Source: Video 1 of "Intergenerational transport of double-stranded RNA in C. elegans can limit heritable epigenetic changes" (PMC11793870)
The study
The authors examine how double-stranded RNA moves from a parent's circulation into the germline and progeny through the importer SID-1, and how this affects gene expression in the germline. One gene they follow is sdg-1, which lies within a retrotransposon and encodes a protein of unknown structure.

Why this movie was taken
It is part of the basic description of where SDG-1 protein is found in living animals. SDG-1 is tagged with mCherry at its own gene (both identical copies), apparently in an otherwise wild-type adult hermaphrodite. Single fluorescence view, shown inverted: darker means more signal. The movie concerns the germline, including oocytes; the –1 oocyte is the next to be fertilized. The paper notes that punctate intestinal signal is probably autofluorescence and that dots around the proximal germline may be non-specific. The file holds about 15 distinct images; the time interval is not given. Scale bar 20 µm.

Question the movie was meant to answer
Where within germline cells is SDG-1::mCherry found, and does this differ between cells or change over time?

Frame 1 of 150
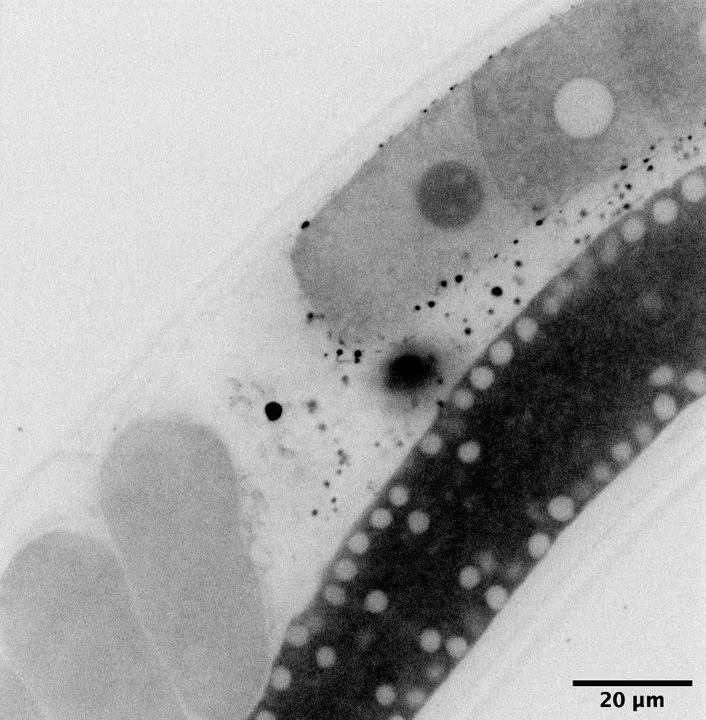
This is the proximal germline of an adult hermaphrodite, where oocytes queue in single file, arrested in meiotic prophase. Sperm signals normally trigger the –1 oocyte to mature: its nuclear envelope breaks down, sheath cells contract, and it is ovulated into the spermatheca, fertilized and passed to the uterus as an embryo. SDG-1::mCherry, made from its own gene, reports where this retrotransposon-encoded protein sits as oocytes move through that sequence.

The two neighbouring oocytes already handle SDG-1 in opposite ways. The –1 oocyte, nearest the presumed spermathecal region and the uterine embryos, concentrates it in an 11 µm nucleus at very roughly 1.8 times its cytoplasmic level, whereas the –2 oocyte keeps it largely out of its nucleus, at about half. The –1 oocyte has probably begun to mature. A later study of this tagged protein describes it as excluded from non-dividing nuclei until envelope breakdown in –1 oocytes (PMC13277809). The round edge of the –1 nucleus does not show that its envelope is sealed, because in C. elegans oocytes a fenestrated membrane envelope persists around the spindle through metaphase I (PMC12495482). One frame cannot show when the protein entered, and import through intact pores is still possible. The embryos carry diffuse signal without a distinct nucleus in this plane, possibly protein inherited from the oocyte.

The intestine is strongly and diffusely labelled around pale, round inclusions, probably lipid or yolk stores, but autofluorescence may contribute. The dots around the oocytes may be non-specific, so I would not read them as SDG-1 granules.

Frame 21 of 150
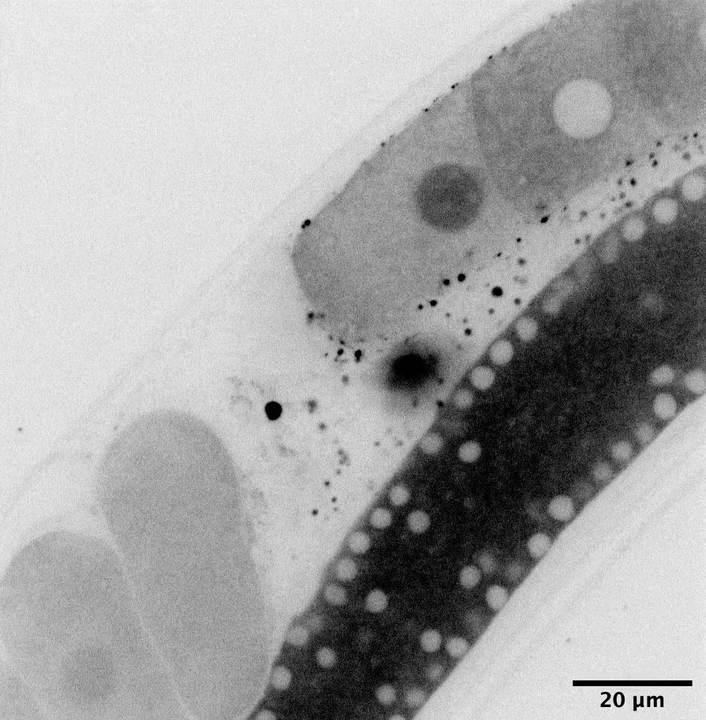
One uterine embryo is now concentrating SDG-1::mCherry in a round nucleus about 9.5 µm across, and is probably entering mitosis. The excess over its cytoplasm roughly doubled by the middle of the interval and was about three times the barely detectable starting level by its end. The nucleus did not widen as it gained signal, which argues against a sphere simply moving into focus. In companion movies of the same tagged protein, embryonic nuclei exclude SDG-1 through interphase and gain it as they approach division, so a nucleus opening to cytoplasmic protein fits better than import into a newly formed one. Its size, and the absence of visible cell boundaries, suggest a very early embryo, perhaps one-cell. The neighbouring embryo remains diffuse.

The oocytes kept their contrast, nuclear in –1 and nuclear exclusion in –2, with both nuclear outlines round. The –1 oocyte has not moved toward the spermatheca.

The dots beside the oocytes smeared briefly along the gonad's axis and then became round again. The –2 nucleus shifted about half a micrometre toward –1 and partly returned, while the intestine stayed sharp. This is probably a sheath-cell contraction that pulls on the oocytes too; in other work such contractions intensify before ovulation.

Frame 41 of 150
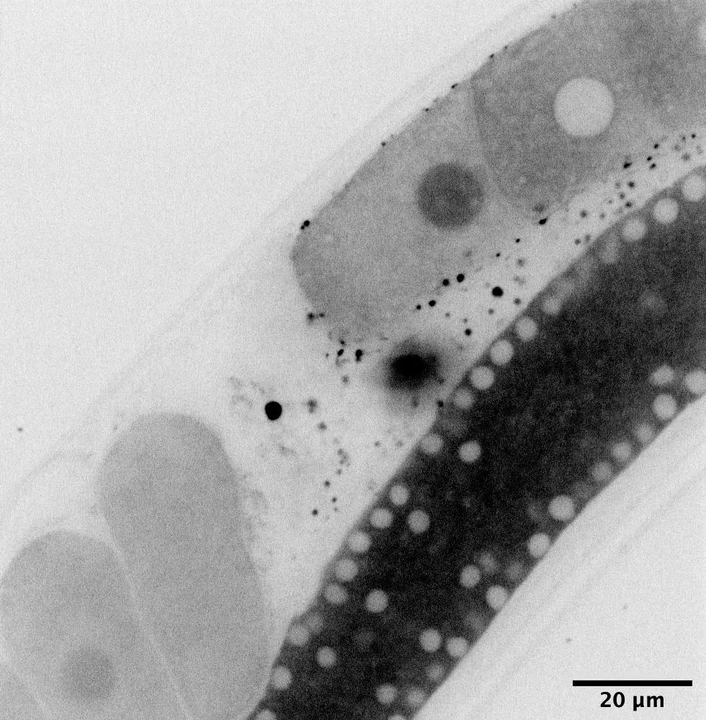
The oocytes are holding their SDG-1::mCherry distributions steady. The –1 nucleus keeps its enrichment and the –2 nucleus keeps excluding the protein, with no visible intermediate in either and both outlines still round. The –2 gradient argues for a working nuclear barrier in that cell. The –1 excess does not require one: in C. elegans oocytes soluble tubulin, kept out of the nucleus in prophase, concentrates in the nuclear volume once the envelope becomes leaky, without binding there, because yolk granules and mitochondria take up space in the cytoplasm (PMC11222656). SDG-1 may be held in the –1 nucleus in the same way, or by binding or import. How the protein first entered that nucleus remains unseen.

In the embryo, the labelled nucleus gains more signal over the same cytoplasm, but more slowly than before, and is still about 9 µm across. The neighbouring embryo stays diffuse. This continues the earlier rise and fits protein filling an opened nuclear space; a rise in brightness without growth is hard to explain by focus alone.

The dots beside the oocytes shift only slightly and stay sharp, so no strong sheath contraction is evident, and the –1 oocyte has not begun to ovulate.

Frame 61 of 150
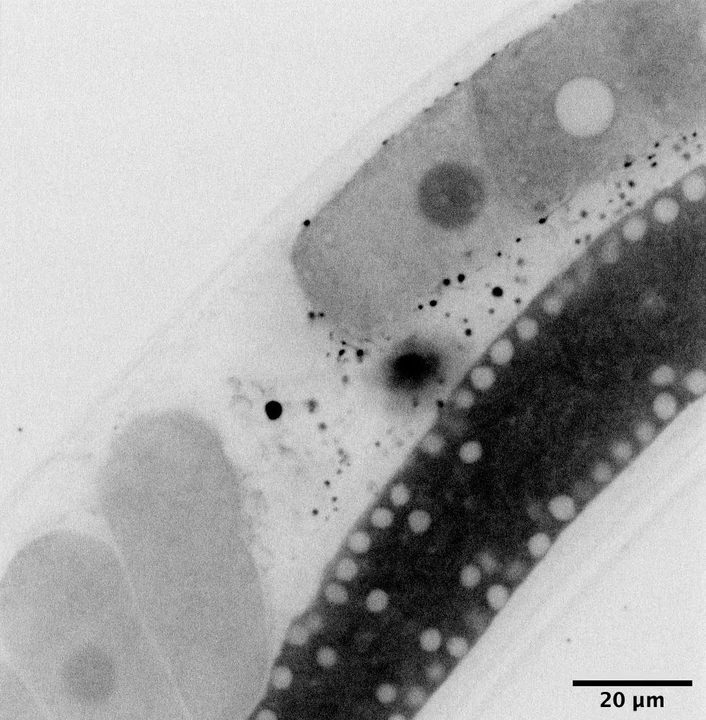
The sheath around the oocytes probably contracted once more and relaxed, without starting ovulation. Midway through the interval, dots along the –2 oocyte and at the leading end of the –1 oocyte were displaced by up to about 1 µm, some of them smeared along the gonad axis, then rounded up near their former positions. The –2 nucleus moved about 0.4 µm toward –1 and came back, while the adjacent intestine stayed sharp. A second such episode supports local, intermittent sheath activity over whole-animal movement. The –1 oocyte stayed in place, so these were probably basal contractions rather than the stronger ones that expel an oocyte.

SDG-1::mCherry localization rode through this unchanged: enriched in the –1 nucleus, excluded from the –2 nucleus, both outlines round. Mild squeezing therefore does not visibly redistribute the protein in either cell. Small paler patches inside the –1 nucleus, 1–2 µm across and also present in earlier frames, might be condensed chromosomes displacing the protein.

The embryo's nuclear signal persists with a somewhat crisper edge and little further gain, so accumulation may be slowing. The neighbouring embryo remains diffuse.

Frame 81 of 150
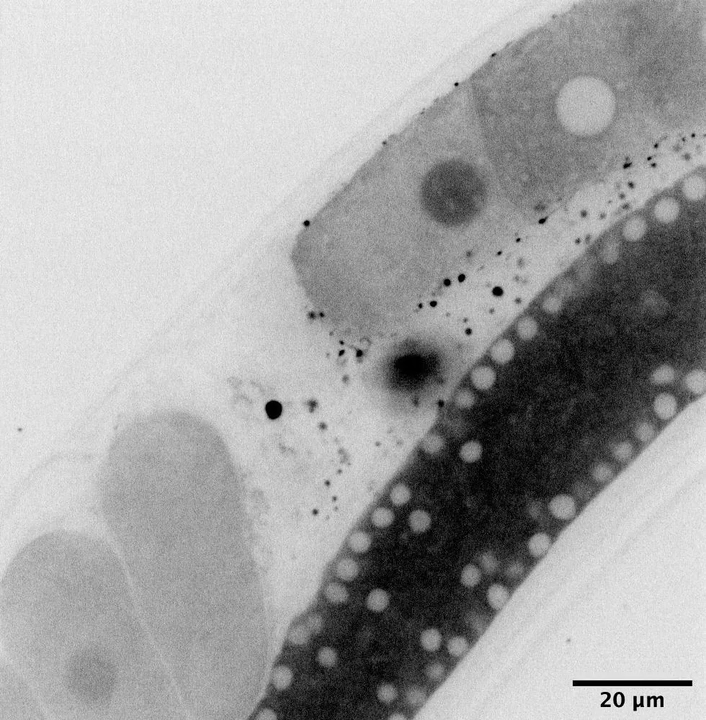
The –1 oocyte shows no sign of being ovulated, but both oocytes are sliding slightly away from the spermatheca. The –1 nucleus and the boundary between the cells moved about 0.6 µm and the –2 nucleus about 0.3 µm, while the intestine stayed still. The dots along the gonad are sharp and nearly fixed, so the sheath appears quiet after the two probable contractions; a slow relaxation of the gonad could explain the drift. The –1 nucleus retains SDG-1::mCherry behind a round edge and the –2 nucleus still excludes it. The protein alone does not show whether –1 is still in prophase, because its nuclear enrichment is what a nucleus opening at maturation would show.

The small paler patches recur inside the –1 nucleus. SDG-1 may fill the nucleoplasm while being displaced by condensed chromosomes or another nuclear body, but without a DNA marker that is a guess. It argues weakly against the protein mainly coating chromosomes.

The embryo's nucleus gains no further signal and is slightly smaller, 8.7 µm against 9.2 µm. Accumulation has levelled off, probably because the protein is distributing passively between nuclear space and cytoplasm or because entry is balanced by loss. The neighbouring embryo remains diffuse.

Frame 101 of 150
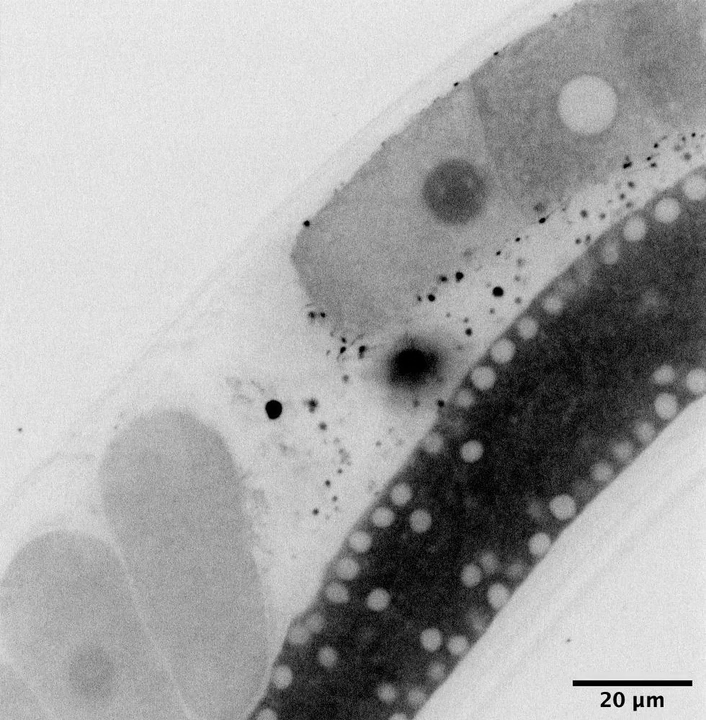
The labelled embryo now seems to be losing nuclear SDG-1::mCherry instead of holding a plateau. Its nucleus became fainter by about a tenth in the first half of the interval and then roughly held, without getting a softer edge, while the surrounding cytoplasm did not visibly change. Fading without blurring argues against a simple loss of focus, although a slightly different section through the nucleus remains possible. Protein released from the nuclear space as the cell proceeds through division would spread into the large cytoplasm with little visible rise there. In companion movies the same protein leaves the nuclear area of dividing embryos after its peak; here no spindle or division is visible.

The –1 oocyte keeps SDG-1 in its nucleus, with paler patches still visible and a distinct round edge, and –2 still excludes it. The –1 nucleus has narrowed a little, from 10.8 to 10.6 µm, while the –2 nucleus kept its size. A few dots along the –1 oocyte's intestine-facing side shifted about 1 µm toward it late in the interval while the intestine stayed put, probably slight local sheath tension. The oocyte has not advanced.

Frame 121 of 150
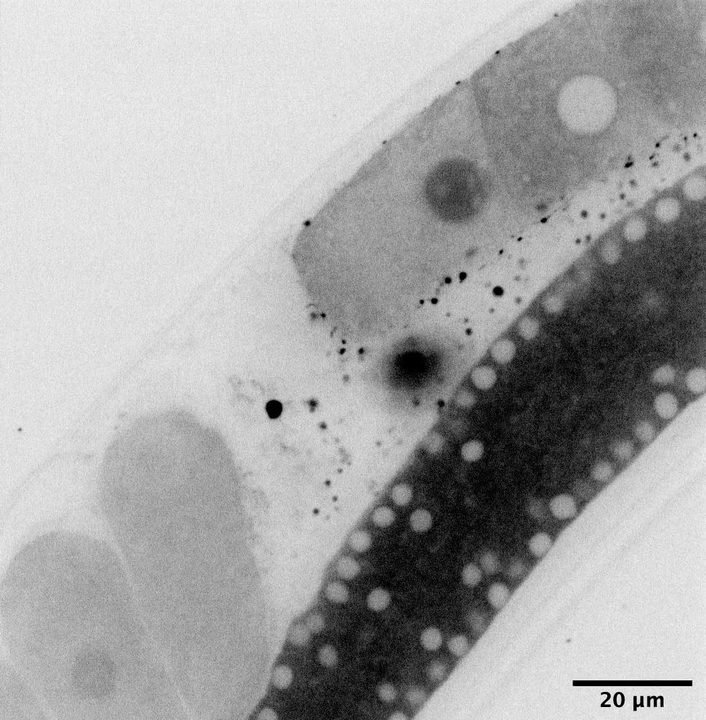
The –1 oocyte is still holding SDG-1::mCherry in its nucleus, but the paler patches inside are now more distinct. Condensed chromosomes displacing the protein would look like this. The nucleus is also still shrinking, to 10.4 µm from 11.2 µm at the start, a loss of about 7% in diameter against about 2.5% for the –2 nucleus. Its contrast with the cytoplasm has not fallen. A nuclear space contracting during maturation is one explanation, a small change in the plane of section another. The –2 nucleus still excludes the protein, with a smooth, round outline.

The few dots that had been drawn toward the –1 oocyte moved back by about half a micrometre, to near their earlier places, while the intestine stayed put. The slight sheath tension has probably relaxed, and the oocyte has not advanced.

The embryo's nucleus faded further and became smaller, 8.2 µm across, without a softer edge. That is consistent with continuing loss of nuclear SDG-1 as division proceeds. The nucleus rising or sinking through the focal plane could contribute to the smaller size, and no division is visible.

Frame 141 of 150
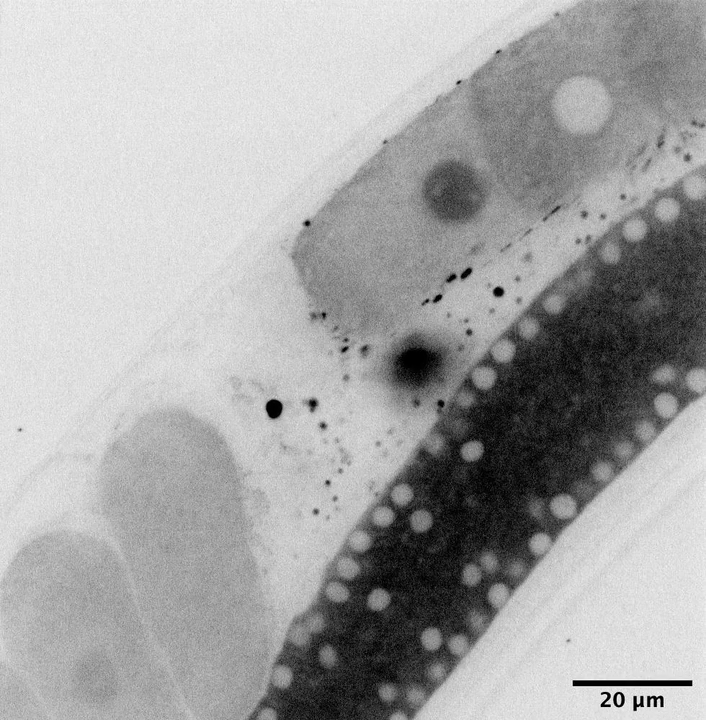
The sheath is probably contracting again, more strongly than in the two earlier episodes. The dots along both oocytes were mostly round midway through the interval, then smeared along the gonad axis and were displaced by about 1 µm away from the spermatheca. The –2 nucleus shifted about 0.8 µm the other way, toward –1, compared with about half a micrometre or less before. The boundary between the two cells blurred and also moved back toward the spermatheca, while the intestine and the dots beside it stayed sharp. Opposite movement of surface dots and oocyte is what a sheath shortening over the cells would produce, and the smears probably record movement during the exposure. The –1 oocyte's leading end has not advanced, so this is not ovulation.

SDG-1::mCherry remains enriched in the –1 nucleus and excluded from –2. The –1 nucleus is 10.2 µm across, still round, with paler patches inside; its slightly softer edge here is shared by –2 and so probably comes from the movement.

The embryo's nucleus shows little or no further loss of SDG-1. It stays faint and about 8.2 µm across, and has shifted by somewhat less than 1 µm within the embryo, without a visible division.

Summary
In the proximal gonad of a C. elegans hermaphrodite, oocytes queue in prophase arrest, and the –1 oocyte is next to be ovulated. SDG-1::mCherry reports how each cell partitions this protein between nucleus and cytoplasm.

From frame 1 to 141 the –1 oocyte kept SDG-1 enriched in its nucleus, very roughly 1.8-fold over cytoplasm, while –2 excluded it to about half. The –1 nucleus shrank from 11.2 to 10.2 µm, mostly after frame 61; the –2 nucleus shrank only about 3%. Since SDG-1 is excluded from non-dividing nuclei until envelope breakdown in –1 oocytes (PMC13277809), the –1 oocyte has probably begun maturation. No envelope marker shows this, and its round outline does not prove a sealed envelope. Paler patches in the –1 nucleus became more distinct late on.

One uterine embryo gained nuclear SDG-1 from frame 1 to about 51, held it until 81, then lost about a quarter to a third of the excess by 121 and changed little afterwards. Its neighbour stayed diffuse.

Dots beside the oocytes were smeared or displaced at frames 11, 51 and 141, each time with the –2 nucleus shifting 0.4–0.8 µm toward –1 while the intestine stayed still, suggesting sheath contractions. Ovulation and division were not seen. The frame interval is unknown, so rates cannot be given.

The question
The movie answers partly. SDG-1 location clearly differs between neighbouring germline cells: it is diffuse in the cytoplasm of both oocytes, enriched in the –1 nucleus and excluded from the –2 nucleus. Every frame from 1 to 141 shows this. I saw no convincing SDG-1 granules; the surrounding dots may be non-specific.

A switch within an oocyte is not shown. Neither oocyte changed state, so a change with maturation is inferred from the cells' order in the queue, in one gonad. Change over time is seen in the embryo. Its nucleus gained signal without widening and later faded without blurring, so focal drift alone is an unlikely cause. Companion movies show the fuller sequence in embryos: nuclei exclude SDG-1 between divisions, become enriched near division, then lose it.

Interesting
1. SDG-1 entry may mark an opening nucleus rather than regulated import: the same enrichment appears in a –1 oocyte and an early embryo. In C. elegans oocytes soluble tubulin concentrates about 1.2-fold in the nuclear volume at envelope breakdown, explained by volume exclusion (PMC11222656). The –1 excess here looks larger, so binding may add to it, if display values are linear. Moderate confidence in the link to division, low in the mechanism. Test: image SDG-1 with envelope and histone markers and a free fluorescent protein of similar size.

2. SDG-1 appears displaced from patches in the –1 nucleus, probably by condensed chromosomes or a nuclear body. This would favour a nucleoplasmic pool over protein coating chromosomes. Moderate confidence in the patches, low in their identity. Test: co-image a histone marker, and photobleach the nucleus to separate binding from free diffusion.

3. The –1 cytoplasm carries roughly a sixth less signal than that of –2. The nucleus occupies little of the oocyte's volume, so nuclear entry alone probably cannot explain the difference; SDG-1 loss, cell growth or imaging depth might. Low confidence. Test: quantify whole-oocyte signal in z-stacks against untagged animals, following –2 as it becomes –1, and compare with feminized animals lacking sperm.

